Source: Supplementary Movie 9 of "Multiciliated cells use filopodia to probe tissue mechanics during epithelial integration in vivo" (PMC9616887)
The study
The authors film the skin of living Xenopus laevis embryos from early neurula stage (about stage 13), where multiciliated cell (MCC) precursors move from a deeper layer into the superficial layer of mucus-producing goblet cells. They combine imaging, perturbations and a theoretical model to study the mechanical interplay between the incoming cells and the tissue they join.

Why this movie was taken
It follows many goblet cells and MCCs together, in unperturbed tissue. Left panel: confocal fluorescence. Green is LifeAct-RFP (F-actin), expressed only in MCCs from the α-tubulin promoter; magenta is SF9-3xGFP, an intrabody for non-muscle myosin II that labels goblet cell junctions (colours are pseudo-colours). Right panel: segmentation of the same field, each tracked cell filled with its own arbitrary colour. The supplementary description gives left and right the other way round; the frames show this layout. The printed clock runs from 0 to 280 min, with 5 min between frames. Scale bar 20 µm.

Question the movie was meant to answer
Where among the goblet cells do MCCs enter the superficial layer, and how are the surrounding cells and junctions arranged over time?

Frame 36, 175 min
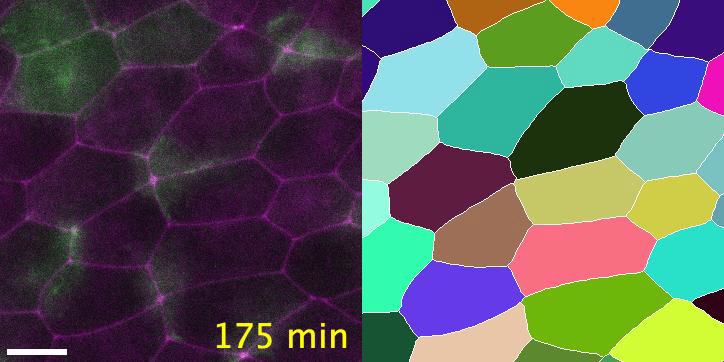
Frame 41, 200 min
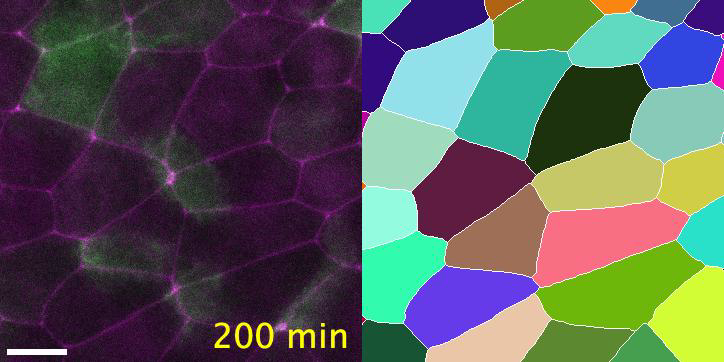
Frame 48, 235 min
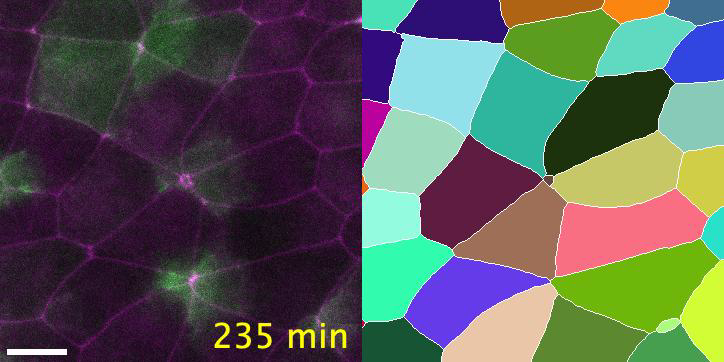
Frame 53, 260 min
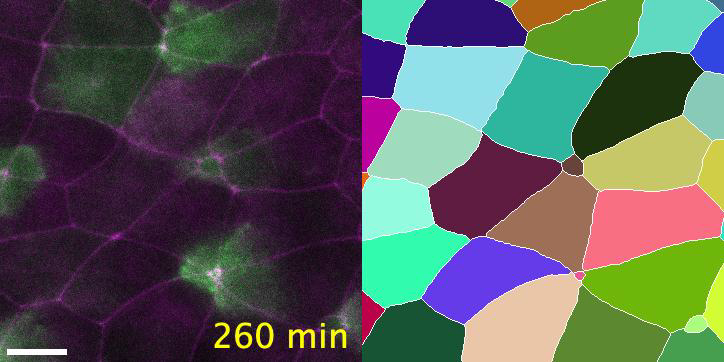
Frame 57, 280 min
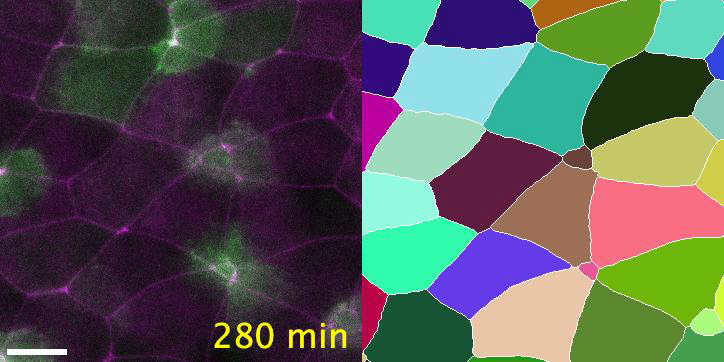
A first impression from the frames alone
Two MCC precursors may converge on one vertex, yet only one apical domain is resolved. LifeAct at lower left and at the lower central vertex is present as two separate patches from about 175 to 205 min. The lower-left patch crosses a goblet border, stretches toward the lower central vertex and, by 220-235 min, merges with its star, a move of roughly 20-25 µm. The merged site becomes the brightest LifeAct structure in the field, with a strong lobe on the arrival side at 235-260 min, five goblet cells meeting and a sixth near, but only one small domain is segmented from 260 min and its size fluctuates. Inference: two precursors may share or compete for this vertex, which could explain the high vertex order, the strong LifeAct and the hesitant opening. One precursor with a long body, or a patch leaving focus, could look the same.

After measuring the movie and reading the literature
Two incoming skin cells may share one corner
In one frog embryo, at one of three opening sites in this movie, a future ciliated cell seems to crawl about 15 µm beneath the skin surface to a cell corner where another already sat, and only one opening is seen by the end.

Multiciliated cell (MCC) precursors crawl beneath the goblet sheet, gather its junctions into a rosette and open an apical surface in the middle. Did two precursors reach one rosette? The test that would decide, counting bodies in depth or by nuclei, cannot be run here. What follows concerns one rosette, 1 of 3 sites with a segmented domain, in one embryo.

The motion is real. From 150 to 200 min two LifeAct patches lie apart, A at the lower-left border and B at the lower central vertex. From 175 to 200 min A closes on the star from 36.8 to 21.0 µm and moves 18 µm rightward against a goblet vertex, so this is not drift. The patches join at 205 min, and A's signal becomes a bright lobe on the arrival side by 240 min.

Two bodies are plausible. Together A and B covered 829 µm² before contact and 870-926 µm² just after; the end value, 680-747, exceeds the central rosette's 508-579 in the same frames. Brightness falls from left to right. In Fig. 4a, 45 min later, a bright star and dimmer patch lie about 20 µm apart where this rosette should be, by my inference.

Other measurements count against it. Area dropped to 703 µm² at 235 min, below the sum. The central patch itself went from 283 to 555 µm² with no visible joiner, so area counts bodies poorly. LifeAct peaked at twice the sum, so intensity does not count them. No internal boundary and only one ring were resolved. I give two co-resident precursors 0.65; B sinking or one long cell remain possible.

Cause is untested. By eye, five goblet cells had nearly converged before A touched, and the central rosette is five-fold too, so a second cell is not needed for high order. My attempt to measure vertex order and domain area failed. Who owns the opening is unknown.

Fig. 4e appears to score this rosette as one six-fold integration. The paper knows competition: Supplementary Fig. 6 outlines a 'competing MCC', and in Movie 12 a second cell approaches as the first moves off, never joining: 0 of 1 unperturbed movies repeat it. In Movie 5 an LSR-depleted cell overlaps a control cell near one domain, a perturbed analogue. Supplementary Fig. 5g-k stayed unopened.

What is left as new is one apparent newcomer joining an occupied vertex: a single case of a known kind, of modest interest.

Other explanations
1. B leaves or sinks as A arrives, about 0.15. For: area falls to 703 µm² at 235 min, below the sum; in Movie 12 an MCC moves off a junction. Against: LifeAct persists on B's side and area recovers to 873 µm².
2. One precursor with a long or two-part body, about 0.12. For: only cortex near the surface is seen; one MCC spans several vertices in Movie 12; single-site patches change area twofold. Against: a dark gap for about 50 min and independent motion.
3. A sinks or retreats and the brightening is B alone, about 0.06. For: the paper reports F-actin rise during insertion. Against: the brightest lobe is on A's arrival side and A's signal moves continuously into it.
4. Drift, display scaling or bleed-through, about 0.02. Against: tissue-relative motion and patches that cross goblet borders.

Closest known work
Nearest opened: PMC9616887 (source). Same: MCC lateral movement, probing several vertices, rosettes, and a 'competing MCC' near the same junction (Supplementary Fig. 6, Movie 12). Left as new: one apparent case in which the newcomer joins an occupied vertex instead of staying separate.
Not opened, openings of abstracts only: PMC12274442 (calcium in MCC apical emergence), PMC10482390 (MCC extrusion, later stage), PMC6994656 (regenerating aggregates); none mentions two MCCs at one vertex in the part shown. The Scf/Kit spacing paper cited by the source was not found by search and not read. Five title/abstract searches (27-29, 36, 37), so absence from print is weakly tested.

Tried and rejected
Drift as the cause of the approach: rejected. Threshold dependence: thresholds 9-18 agree, 6 shifts the merger one frame earlier. A second SF9 ring: looked for, not found. LifeAct intensity as a body count: rejected, not additive. Area as a body count: weak, since the central patch went from 283 to 555 µm² without a visible joiner. Automatic count of cells at the vertex and of domain area: returned nothing even where a domain is visible, so a failed measurement, not a negative. Second body as cause of the high vertex order: not supported. Movies 11, 13 and 14 were decoded but not viewed.

